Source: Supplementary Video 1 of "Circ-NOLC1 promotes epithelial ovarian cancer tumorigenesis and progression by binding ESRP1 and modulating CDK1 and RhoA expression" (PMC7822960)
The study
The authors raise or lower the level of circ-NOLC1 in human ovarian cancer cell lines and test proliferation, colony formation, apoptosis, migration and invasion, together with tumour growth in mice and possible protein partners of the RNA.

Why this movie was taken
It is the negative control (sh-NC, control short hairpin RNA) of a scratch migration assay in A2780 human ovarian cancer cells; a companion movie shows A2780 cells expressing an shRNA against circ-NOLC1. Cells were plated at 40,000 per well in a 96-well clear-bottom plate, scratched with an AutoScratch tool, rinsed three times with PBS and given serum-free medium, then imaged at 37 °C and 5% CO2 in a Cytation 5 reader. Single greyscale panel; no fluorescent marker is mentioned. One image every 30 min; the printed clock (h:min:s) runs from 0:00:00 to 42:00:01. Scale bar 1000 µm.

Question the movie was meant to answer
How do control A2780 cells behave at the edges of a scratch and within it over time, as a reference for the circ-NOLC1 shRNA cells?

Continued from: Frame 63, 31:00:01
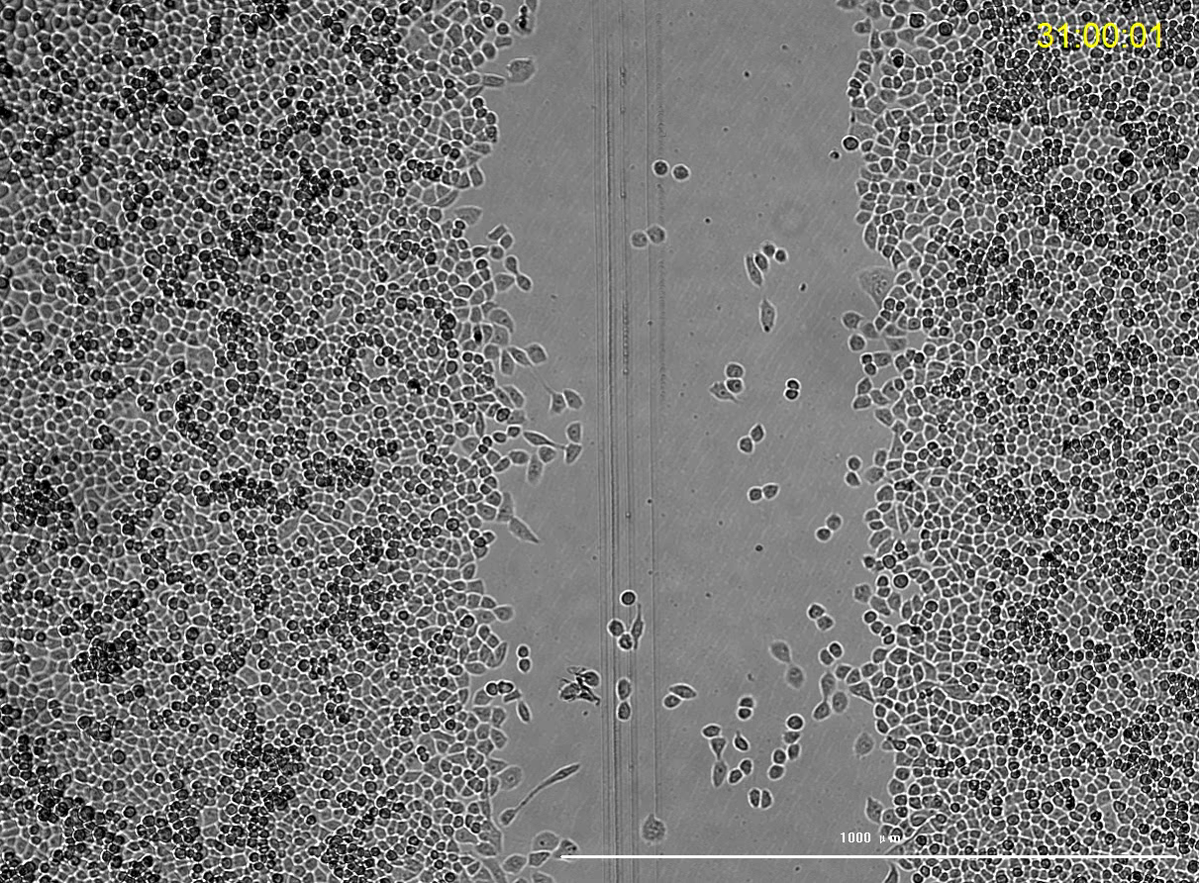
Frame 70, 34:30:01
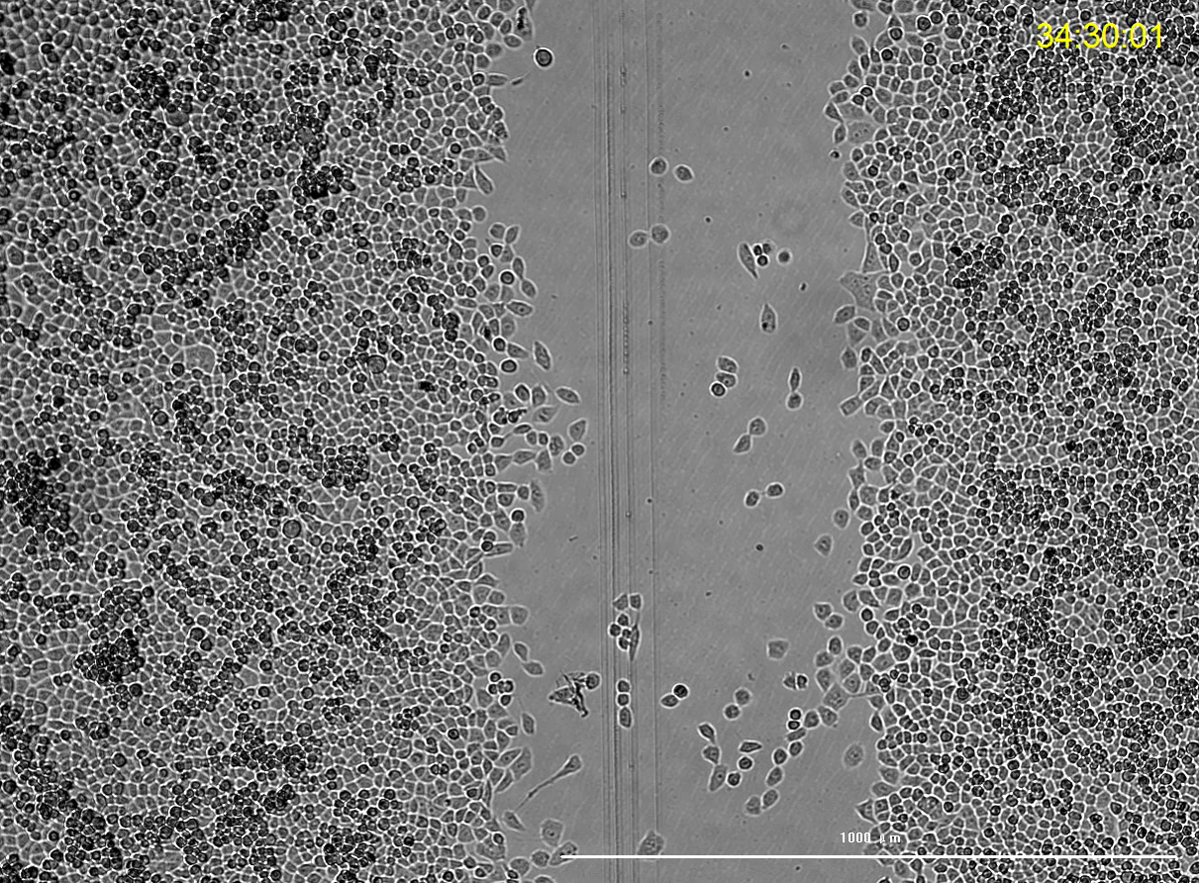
Control A2780 daughters re-spread while other gap cells go on dividing, so proliferation here is continuous rather than a single burst. The compact right-hand mid-gap pair stayed rounded until about 33:00, then became two linked spindles, probably rebuilding integrin adhesions and lamellipodia after mitosis. Neighbouring pairs have also flattened, but with little net travel. A round lower mid-gap cell became two by 31:30, at least three of its neighbours split by 34:00, and one cell in the upper-right group divided late.

The linked lower-left sisters parted between 32:30 and 34:00. The rear daughter became a separate cell and flattened, while the front daughter widened toward the gap and kept a thin tail, consistent with front-led crawling that pulled the bridge apart. Near the top, an edge cell crawled out on a long tail and then rounded, possibly for mitosis. The margins advanced about 20–25 µm, unevenly; the broad right-hand cell is now more pointed toward the gap.

In the left sheet, scattered round cells gathered into a compact band by 33:00 while polygonal cells persisted around them, suggesting that many lie loosely on top. A few look enlarged and smooth, so mitosis or swelling before death are both possible.

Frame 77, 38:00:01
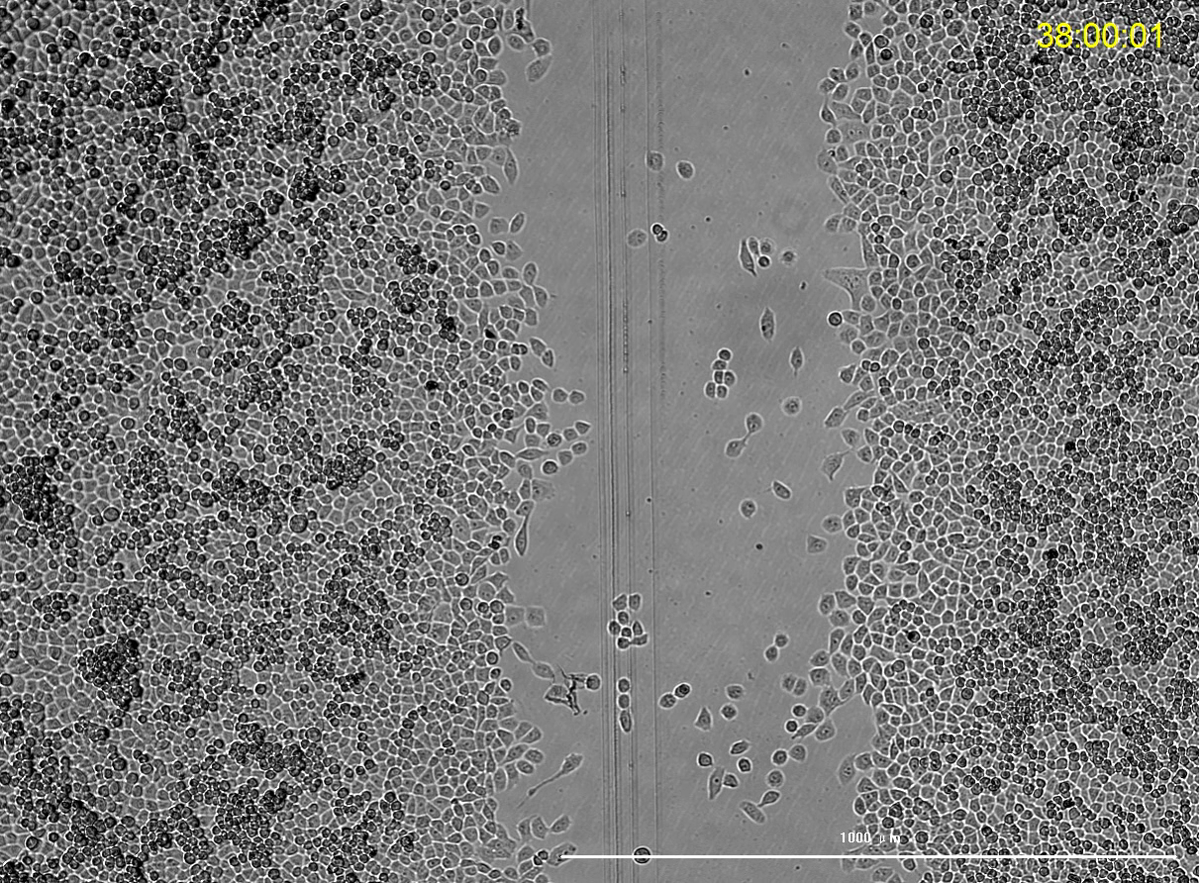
Control A2780 cells go on dividing near the margins and in the gap while both edges advance about 20–25 µm. A mid-gap cluster of three became six between 35:00 and 36:00, each cell rounding and splitting in turn. Two of the three were sisters born at about 20:30 that divided half an hour apart after some 15 h; the third, born at about 17:30, took 17.5 h although its own sister had divided by 31:00, so sisters are not always synchronous. The edge cell that left the sheet near the top was two cells by about 35:00, so its rounding was mitotic. A flattened cell off the lower right margin rounded by 36:00 and was a pair by 37:00. A lower-left edge cell also split, and one of an upper-gap pair rounded, then became two-lobed at 38:00.

The broad low-gap cell whose earlier division appeared to fail became a large sphere by 38:00, probably re-entering mitosis about 20 h later.

The linked right-hand spindles moved to about 80 µm apart, whereas the lower-left spindle hardly advanced. The broad right-hand edge cell extended a pointed protrusion.

In the left sheet, round cells coalesced further, exposing continuous polygonal cells between clumps. This supports a loose upper layer held by weak cell–cell adhesion, though its viability remains unclear.

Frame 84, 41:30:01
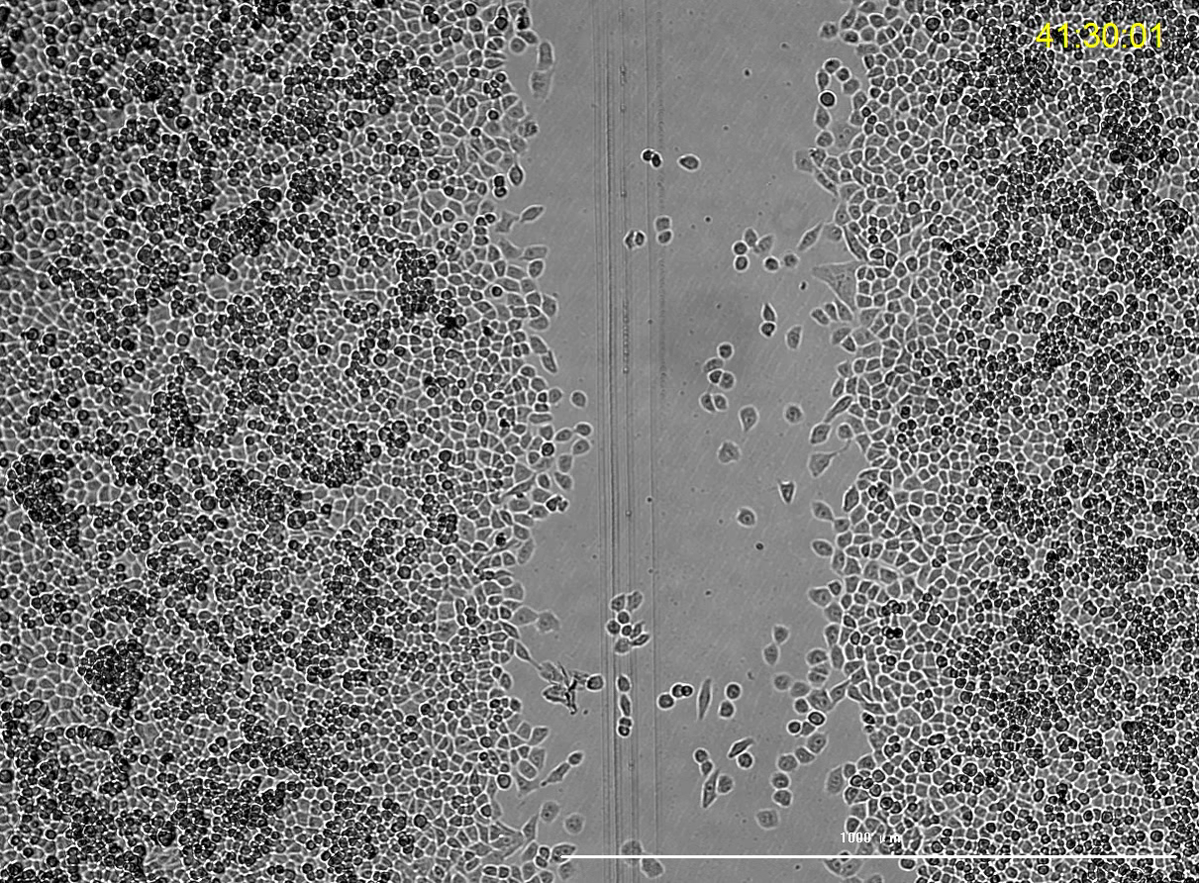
Control A2780 cells keep dividing in the gap, where daughters stay mostly in place, while both margins gain a further 20 µm. The large sphere low in the gap split by 39:00 into what first looked like three lobes and settled into two re-flattening cells by 40:30. A multipolar division after failed cytokinesis could produce this; in other cancer cells, polyploid cells made by failed cytokinesis divide multipolarly more often than bipolarly (PMC6721694). A round cell off the upper right margin split by 38:30, and a mid-gap spindle rounded by 40:00 and is now two cells. In the upper gap, the sister of the cell two-lobed at 38:00 rounded by 41:00 and now looks two-lobed itself, so these sisters appear to divide about 3 h apart. The lower-left spindle contracted by 40:00 and was two bodies by 40:30: a second division, about 18 h after the one that produced it.

Cumulatively the gap has narrowed from roughly 0.8 mm to about 0.43 mm. Each margin moved near 2.4 µm/h during the first 12 h but about 6 µm/h after 24 h, so closure accelerated, probably through crowding from behind plus crawling. The wound remains open. Round-cell clumps in the sheets persist, with viability unresolved.

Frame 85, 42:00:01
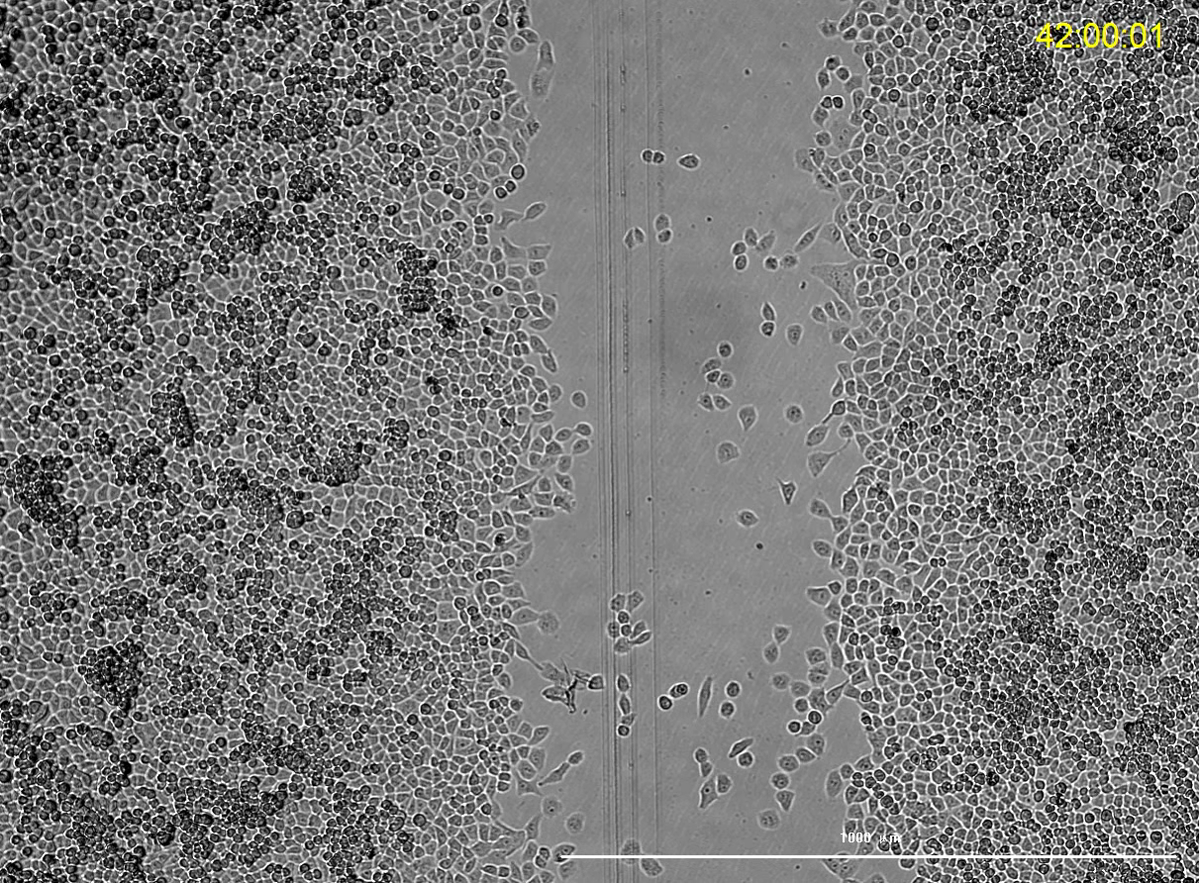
Control A2780 cells are finishing the divisions under way half an hour ago, while the wound edges barely move. The two-lobed upper-gap cell has become two distinct, abutting cells, confirming cytokinesis and supporting the estimate that these sisters divide about 3 h apart. Rounded pairs at the mid-left margin and in the lower right of the gap have become more angular, as expected if daughters are rebuilding adhesions and spreading.

At the mid-right margin, an elongated cell has pulled into a round body, leaving a thin strand toward the cell in front. This could be early mitotic rounding with a retraction fibre or ordinary tail recoil; the recording ends before that is settled.

After 42 h the wound remains open by about 0.43 mm. The sh-NC baseline is therefore gradual, accelerating but weakly coordinated invasion combined with persistent proliferation in serum-free medium, so a difference in closure after circ-NOLC1 knockdown could reflect division, survival or motility.

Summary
A2780 cells invade the wound at ragged margins as loosely cohesive individuals, while crowding and division add cells behind them. By 1:30 many sheet cells had re-spread, and by 12:30 they had closed most internal openings and packed tightly, while each margin had moved only about 30 µm. Single cells then crawled out with thin trailing tails, probably pulling with front lamellipodia and integrin adhesions. In the gap, survivors of scratching reattached, and cell after cell rounded, split and re-spread, clearly by 18:00 and continuing to the end. Daughters often stayed joined by long strands before parting, and some cells that left the sheet rounded, divided and re-spread outside it. Both margins became more irregular without a coordinated front, yet sped up: each advanced near 2.4 µm/h in the first 12 h and about 6 µm/h after 24 h. By 42:00 the gap had narrowed from about 0.8 to 0.43 mm, roughly 46%. Meanwhile round cells gathered into clumps over still-continuous polygonal sheets; their viability is unknown.

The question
Control cells close the scratch gradually and incompletely: edges advance unevenly and accelerate, some cells detach and crawl, and gap survivors divide while mostly staying near where they began. The movie answers the descriptive question clearly. The frames at 0:00 and 42:00 show the narrowing, 12:30 shows the first tailed migrant, 27:30 shows linked pairs in the gap, and 34:30 shows dispersing edge cells. The advancing margins covered nearly half of the original gap, more than the scattered cells did. It answers only partly what drives that advance, because division, crowding and crawling all contribute and no marker separates them. Measured the same way, the companion circ-NOLC1 shRNA recording narrowed by about 27%; with one recording each, that difference cannot be assigned to the RNA or to motility alone.

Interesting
1. Gap cells keep dividing in serum-free medium, and several lineages followed from birth to division give cycles of about 13.5–21 h, some sisters splitting together and others 3–4 h apart. Autocrine or internal growth drive could sustain this. Division is certain; the cycle range rests on few lineages. Test with a nuclear reporter, wider lineage tracking, growth-factor receptor inhibitors, and scratches with proliferation blocked.

2. Round cells coalesce into clumps above both sheets, most clearly from 33:00. They could be viable, weakly adherent cells resembling spheroids, or extruded dying cells. Clumping is clear and an upper layer likely; viability is unknown. Test with confocal imaging, caspase and membrane-integrity dyes, and replating of collected clumps.

3. One low-gap cell rounded by 14:30, became lobed at 17:30, re-flattened as a single cell, then rounded again by 38:00 and split through a three-lobed stage into two cells. A broad right-margin cell also rounded at 23:30, re-flattened undivided by 24:30 and kept spreading. Mitotic slippage or failed cytokinesis could make such cells polyploid. Confidence is moderate for the first and low for the second, as nuclei are not seen. Test with histone and tubulin reporters and DNA-content measurement.

